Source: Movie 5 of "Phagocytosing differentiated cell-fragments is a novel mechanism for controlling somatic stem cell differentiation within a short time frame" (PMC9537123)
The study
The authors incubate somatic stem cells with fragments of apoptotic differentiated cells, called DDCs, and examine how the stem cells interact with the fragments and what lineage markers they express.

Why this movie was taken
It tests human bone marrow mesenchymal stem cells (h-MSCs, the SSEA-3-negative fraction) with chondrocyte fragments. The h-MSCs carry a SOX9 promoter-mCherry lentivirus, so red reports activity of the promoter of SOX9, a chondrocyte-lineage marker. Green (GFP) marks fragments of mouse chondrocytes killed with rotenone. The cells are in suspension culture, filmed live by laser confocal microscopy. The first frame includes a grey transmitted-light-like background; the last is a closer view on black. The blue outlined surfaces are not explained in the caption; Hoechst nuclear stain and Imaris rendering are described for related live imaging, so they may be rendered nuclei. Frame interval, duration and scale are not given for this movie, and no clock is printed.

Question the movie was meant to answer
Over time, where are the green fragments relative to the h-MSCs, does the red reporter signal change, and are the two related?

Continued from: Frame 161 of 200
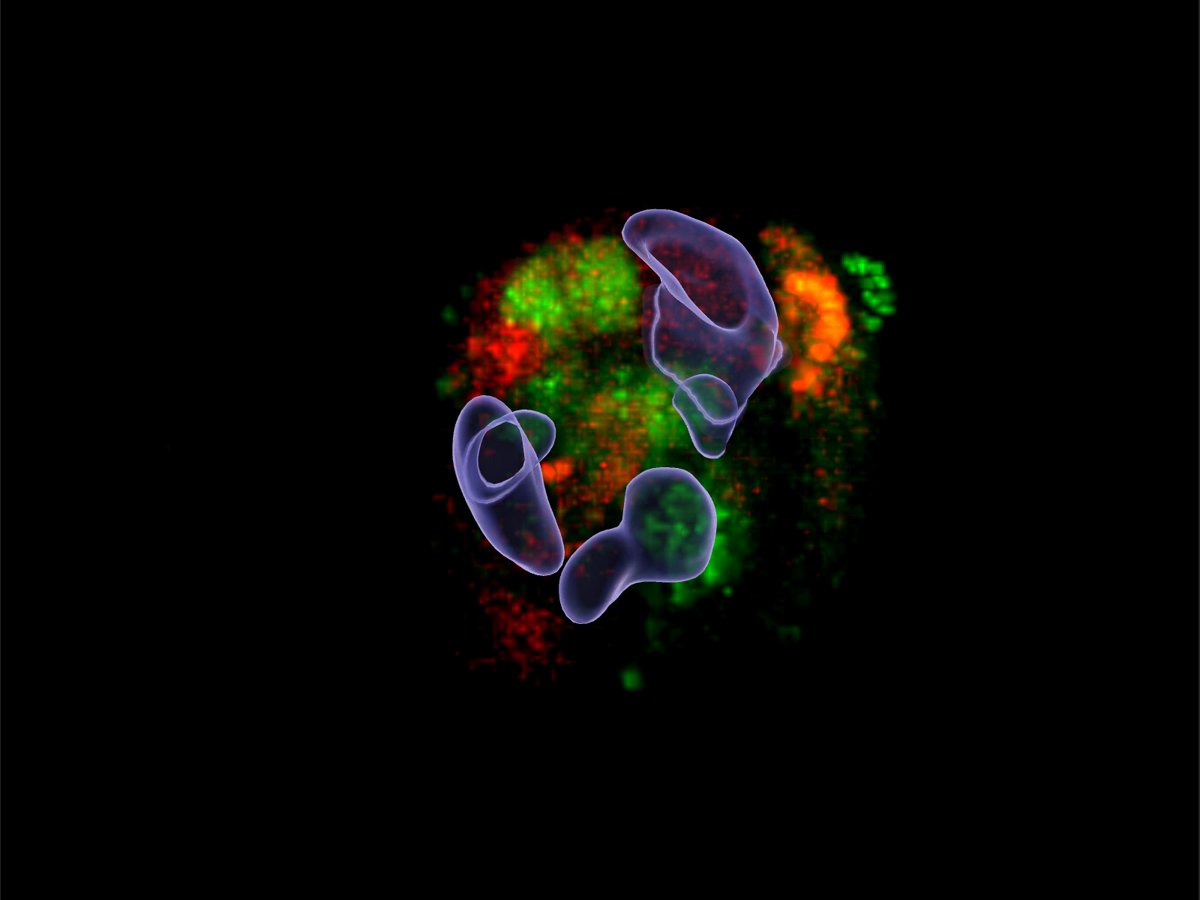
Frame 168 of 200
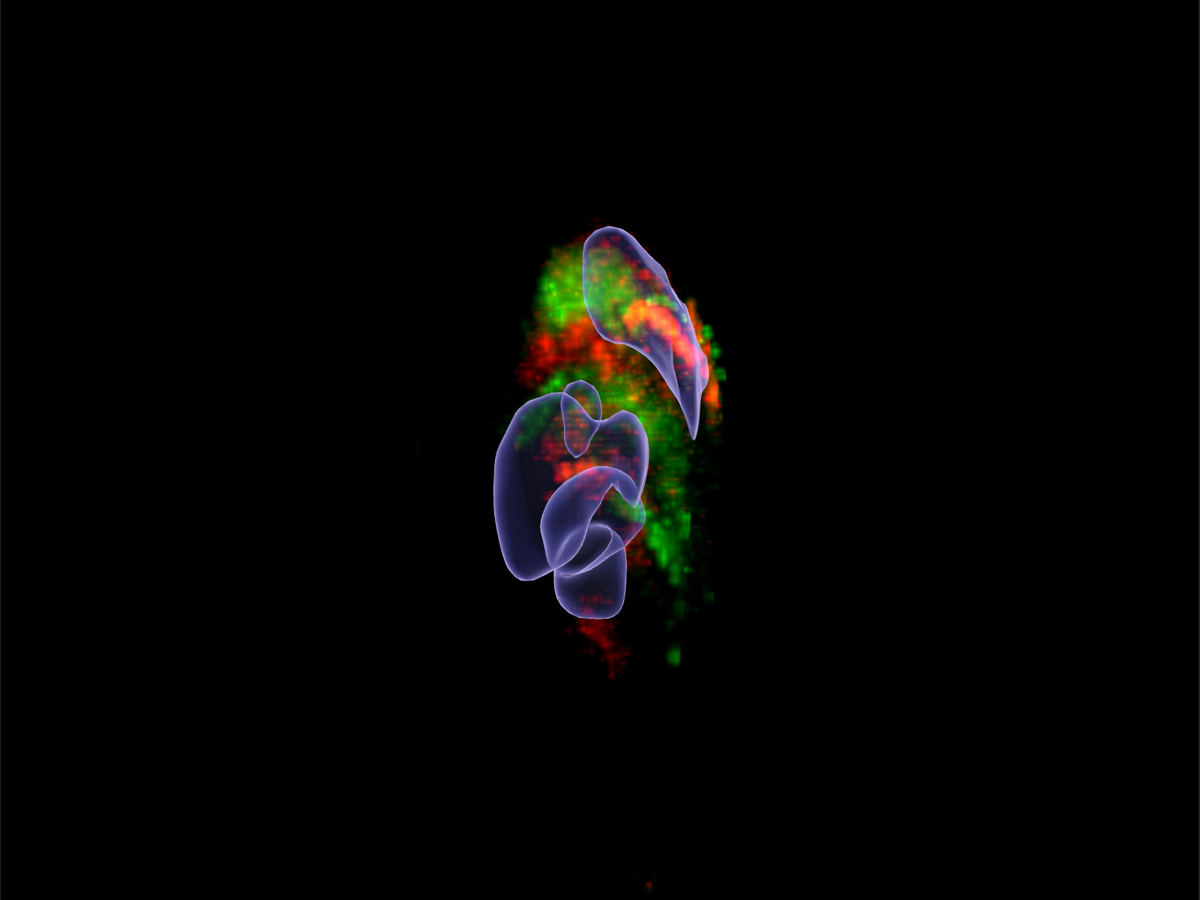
The stem cells show no biological change here: one held time point is being turned in three dimensions, so shifting positions reveal depth and not migration. The labelled volume narrows to about half its face-on width as it approaches a side view, so the "sphere" inferred earlier from its outline may be a flatter aggregate, or only part of its depth was imaged.

The GFP puncta that overlay the rounded lower nucleus slide off it and form a band alongside, supporting my reading that they lay above or below the nucleus. The rim mass carrying both signals increasingly overlaps the upper nucleus, itself a thin, curved shape from this side. Since the two lay side by side face-on, their overlap from the side means that they share much the same depth. The mass therefore sits laterally next to the nucleus, as perinuclear vesicles could, though a neighbouring cell's contents could lie there too.

On the opposite flank, the GFP-rich and mCherry-rich patches remain adjoining but distinct, so their separation is real, at least at the patch scale. Fragments lie close to reporter signal, but neither uptake nor promoter induction is demonstrated.

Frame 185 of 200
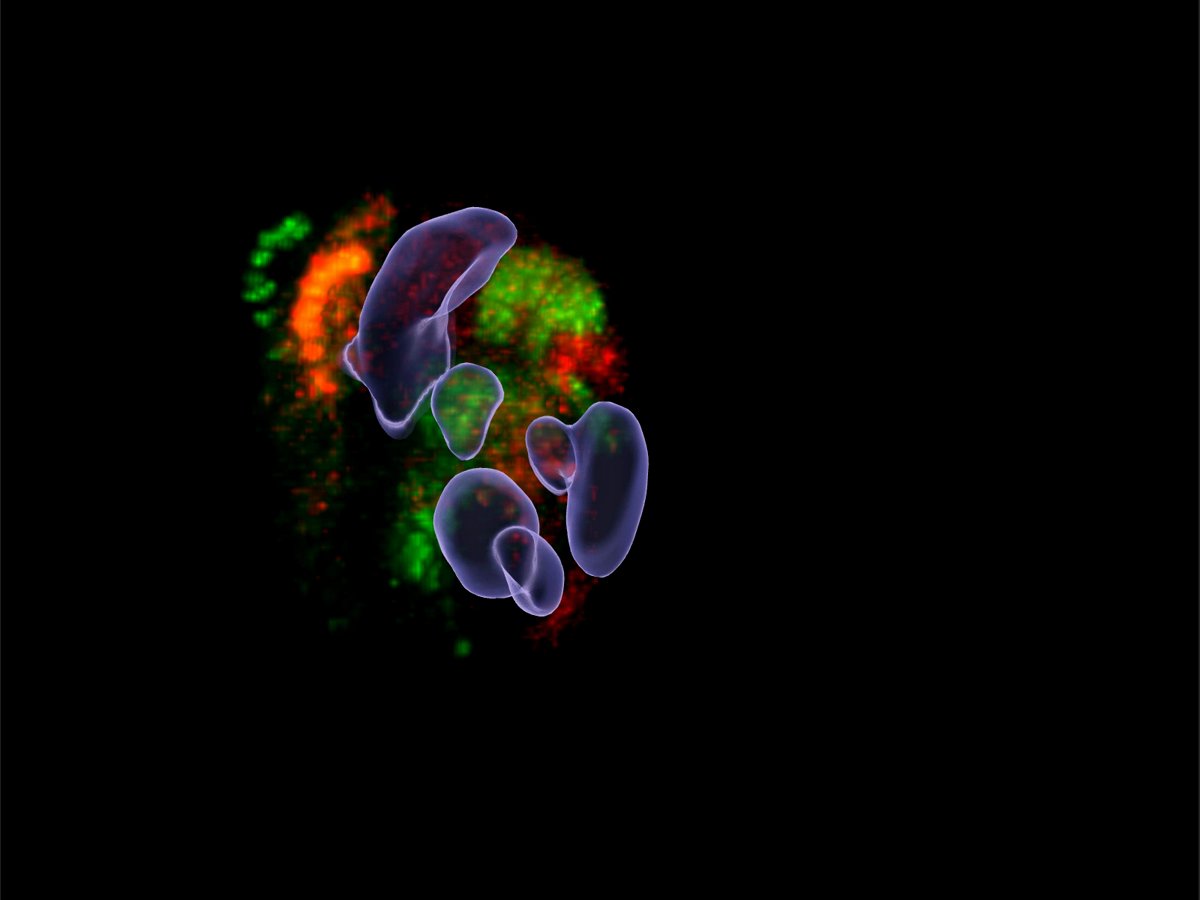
The stem cells still show no biological change: the same held time point passes edge-on and is now seen from behind, so GFP and mCherry patches trade sides by rotation alone. The GFP puncta beside the rounded lower nucleus sweep across it and emerge on its other side, which strengthens the case that these fragments lie outside the nucleus at another depth.

The rim mass carrying both signals slides clear of the upper nucleus and resolves into a crescent of granules beside it. A dark gap separates it from the outer, almost purely GFP pieces, so these are distinct deposits, perhaps older processed material and more recent or merely attached fragments.

On the opposite flank, a rounded GFP patch with fine mCherry specks faces the concave side of the upper nucleus. Bulky engulfed cargo can indent a nucleus, but a rendering merge or neighbouring cell could give the same shape. The compact mCherry patch beside it stays separate, so SOX9 reporter and fragments remain neighbours, with no causal order shown.

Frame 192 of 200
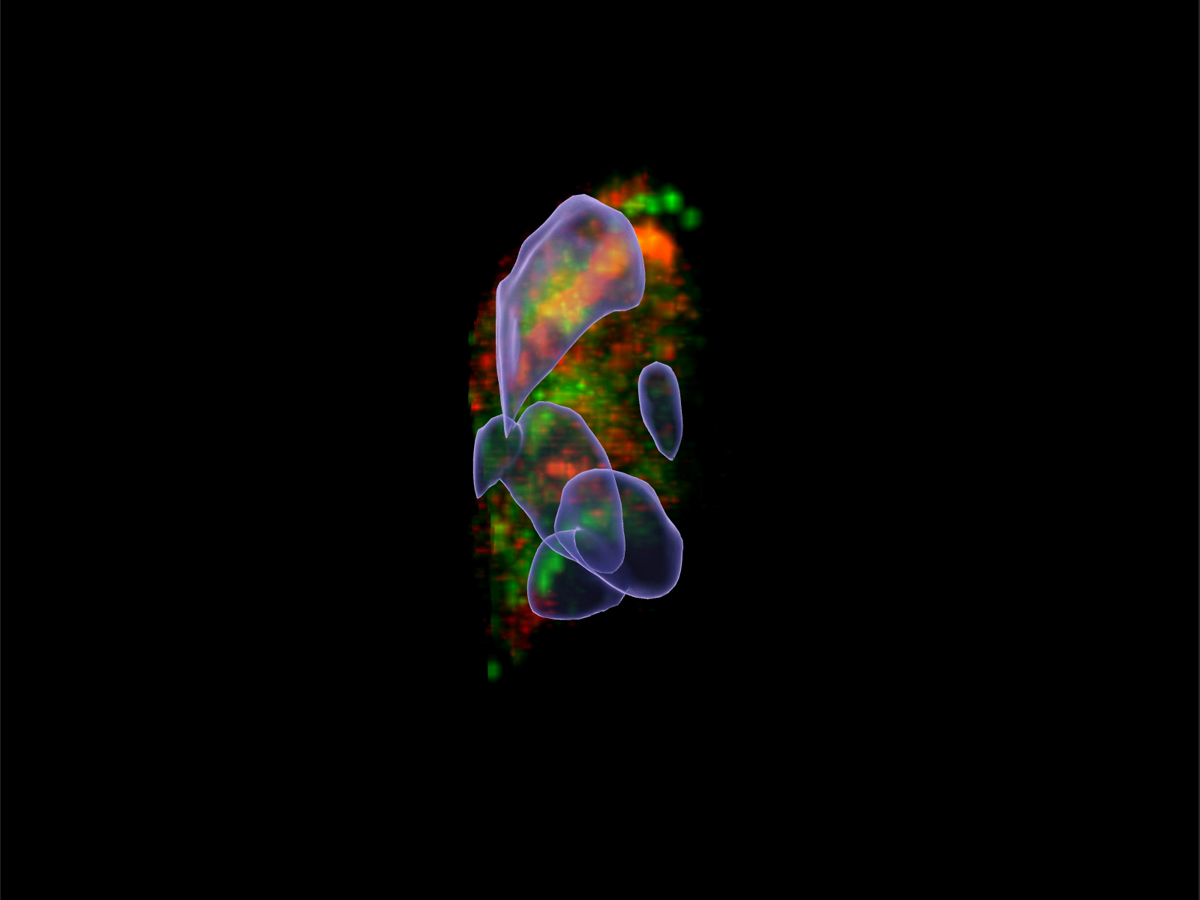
The stem cells show no biological change; the same held aggregate turns edge-on, which tests how closely fragments and reporter really sit together. The rim mass and the GFP-rich patch from the opposite flank, clearly apart before, now overlap across the upper nucleus and look like one mixed deposit. That apparent colocalisation comes from projection, so signal overlap in any single view is poor evidence that fragments and SOX9-mCherry share a cell or vesicle. The outer GFP pieces swing past the nucleus yet stay beside the rim mass, supporting their closeness in depth.

Signal ends along a straight face where the upper nucleus is also flattened. The imaged volume therefore probably cuts through the aggregate, favouring incomplete depth over a truly flat cluster, and nuclei at that face may be partial. This weakens my suggestion that cargo indents the upper nucleus. One small nuclear surface separates from the others, so it lies at a different depth, but it could be a nuclear fragment or a partly rendered nucleus.

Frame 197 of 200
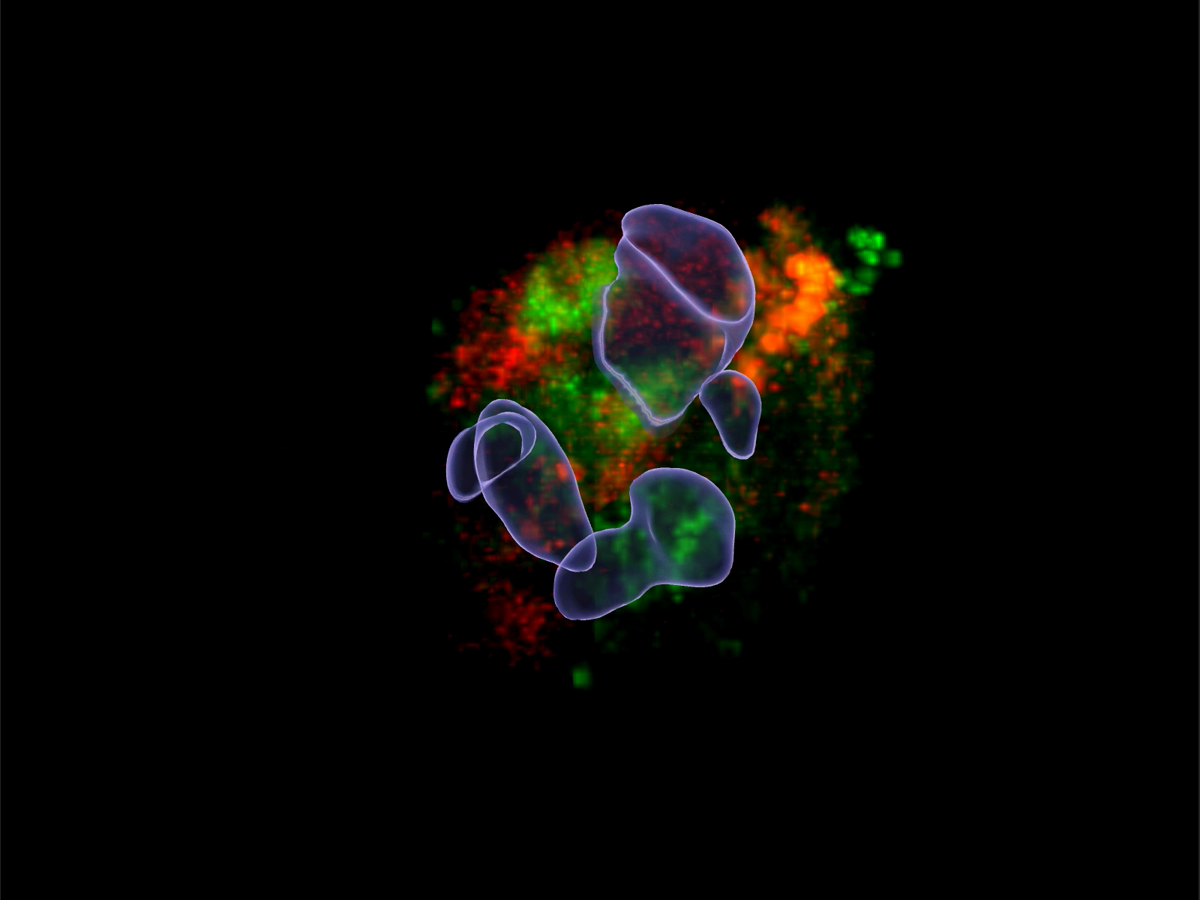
The stem cells show no biological change; the held aggregate turns back toward a broad face, and the apparent mixing of fragments and reporter over the upper nucleus comes apart. The GFP-rich patch emerges on one side of that nucleus, beside its mCherry-rich neighbour, and the rim mass on the other, confirming that their overlap was a projection effect. The rim mass keeps its dual signal as a bent row of granules beside the nucleus, partly crossing its edge in this view, which fits perinuclear vesicles but still allows autofluorescence. The outer GFP pieces resolve into several small, rounded bodies with almost no mCherry, as expected for fragments attached or recently captured.

A sharp crease now divides the upper nuclear surface, and two lower surfaces share a waisted outline. Each may be touching nuclei rendered together, or a folded or lobed nucleus, so counting surfaces does not reliably count cells. GFP puncta overlie the rounded lower nucleus again, as its different depth predicts. Proximity is well supported; SOX9 induction by fragments is not.

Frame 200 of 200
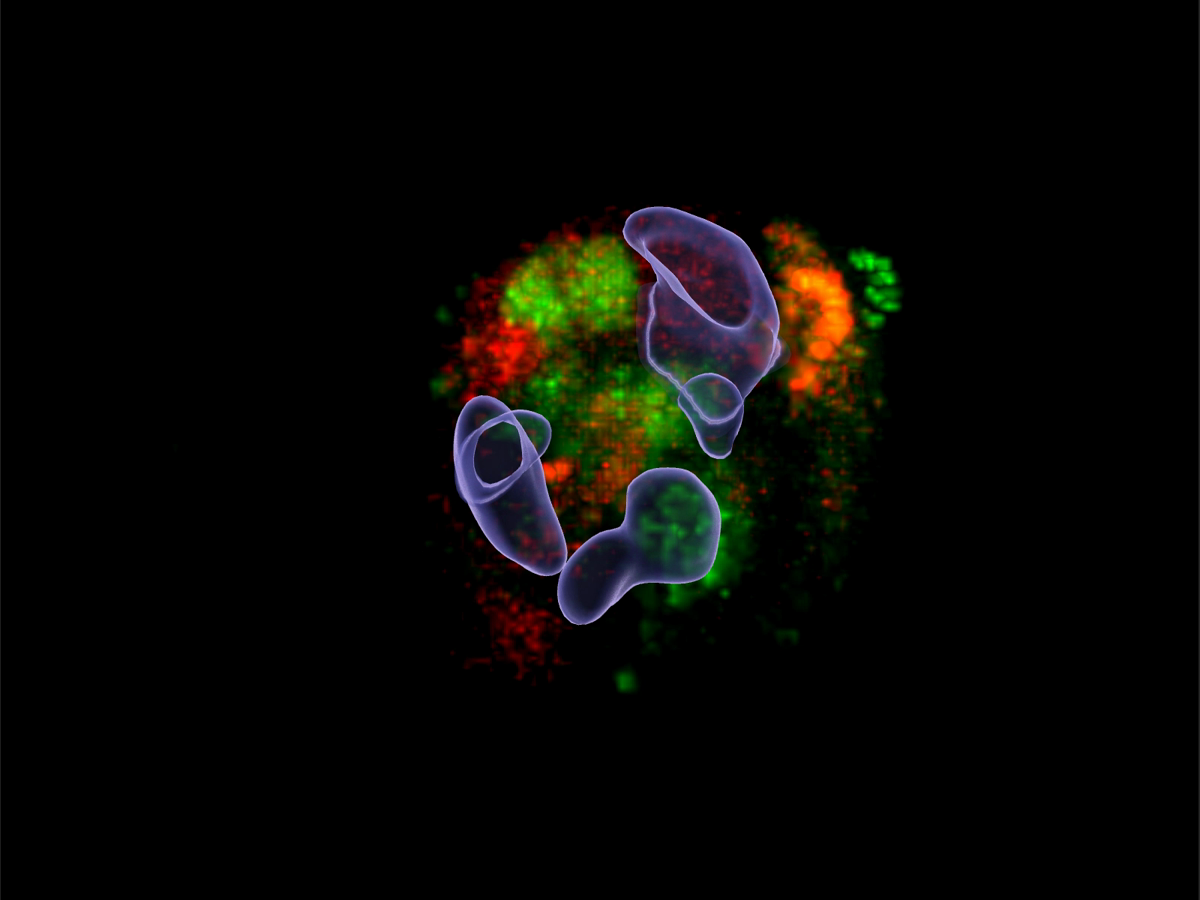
The stem cells show no biological change, as the held aggregate completes its turn and returns to the face-on view from which the rotation began. The GFP-rich patch slides clear of the upper nucleus as a rounded, nucleus-sized domain with sparse mCherry specks, which could be a fragment-laden cytoplasm or one large chondrocyte remnant. Its mCherry-rich neighbour still adjoins it without much mixing. A dark gap opens between the rim mass and the upper nucleus, and its granules curve around a dim space next to that nucleus. That could be vesicles around an unlabelled vacuole, but no membrane marker shows this. A compact mCherry spot emerges from behind the elongated nucleus, so it lies outside it.

Overall, the movie shows stem cells clustering with chondrocyte fragments closely associated, probably partly internalised. SOX9-mCherry is strong in some GFP-bearing regions, but no tracked cell demonstrably captures a fragment and then brightens, so induction remains unproven here.

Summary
Dying cells generally shed membrane-bound fragments that neighbours can bind, engulf and digest in lysosomes; bone marrow stromal cells can do this too (PMC10349065). Here, human mesenchymal stem cells meet fragments of killed mouse chondrocytes, and mCherry is meant to report SOX9 promoter activity. No clock is given, so times are frame numbers; each recorded time point lasts about three to four frames.

At frame 1, the stem cells are scattered; some already carry GFP material, and mCherry is weak and granular. One GFP-holding cell shows more mCherry at frames 2–7, then cannot be followed. By frame 26 the cells are gathering, and an already bright mCherry- and GFP-positive cell is in view; it joins the cluster by frame 53. Through frames 81–108 the cells compact into a rounded aggregate, probably through adhesion and cortical tension, while cells and fragments shift inside it. Over frames 122–136, a mass with both signals enlarges at the rim, perhaps exposed by tumbling, and GFP pieces appear beside it at 136. From frame 136 a single time point is held, enlarged, and from 161 turned once around, so later frames show spatial arrangement without further biological change.

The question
The movie answers it partly. Chondrocyte fragments are free and cell-associated at frame 1, then lie in and around the stem-cell aggregate by frame 81. Many are probably internalised, but no membrane marker proves it. Total mCherry jumps about eightfold at frame 26, when the bright cell comes into view, halves by frame 53 and then fluctuates without a sustained rise to frame 132. It remains higher than in the scattered cells of frame 1, largely because that cell joined. Fragments and reporter are neighbours and sometimes overlap, as in the rim mass; rotation (frames 185–200) shows other patches remain distinct. No tracked cell captures a fragment and then brightens, so fragment-induced SOX9 promoter activity is not demonstrated.

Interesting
First, mCherry is granular, not spread through the cytoplasm, and the rim mass curves around a dim space (frames 160, 200). In the study's companion film of Muse stem cells with a GATA4-promoter mCherry, a followed cell holds fragments and its signal comes to fill the cell body. Granules here could be mCherry persisting in lysosomes, where it resists acid quenching (PMC3931630), or autofluorescence. The pattern is clear; its cause is uncertain. A LAMP1 or membrane label, spectral imaging and stem cells without the reporter would test this.

Second, mCherry does not rise with compaction: the jump comes before the bright cell joins, and the signal falls as the cluster rounds up (frames 26–53). In other work, aggregation alone can start mesenchymal stem cells making cartilage glycosaminoglycans within seven days without added TGF-β (PMC6329065), so a slower effect of clustering remains possible. Fragment-free aggregates, and fragment-fed cells kept apart, would separate the two.

Third, a rounded, nucleus-sized GFP domain adjoins an mCherry-rich patch (frames 160–200). It may be a fragment-laden stem cell or a large chondrocyte remnant signalling to its neighbour. Their separation is fairly secure; cell identity is not. Species-specific nuclear staining, membrane labels and uptake inhibitors, with continuous tracking, could distinguish these.

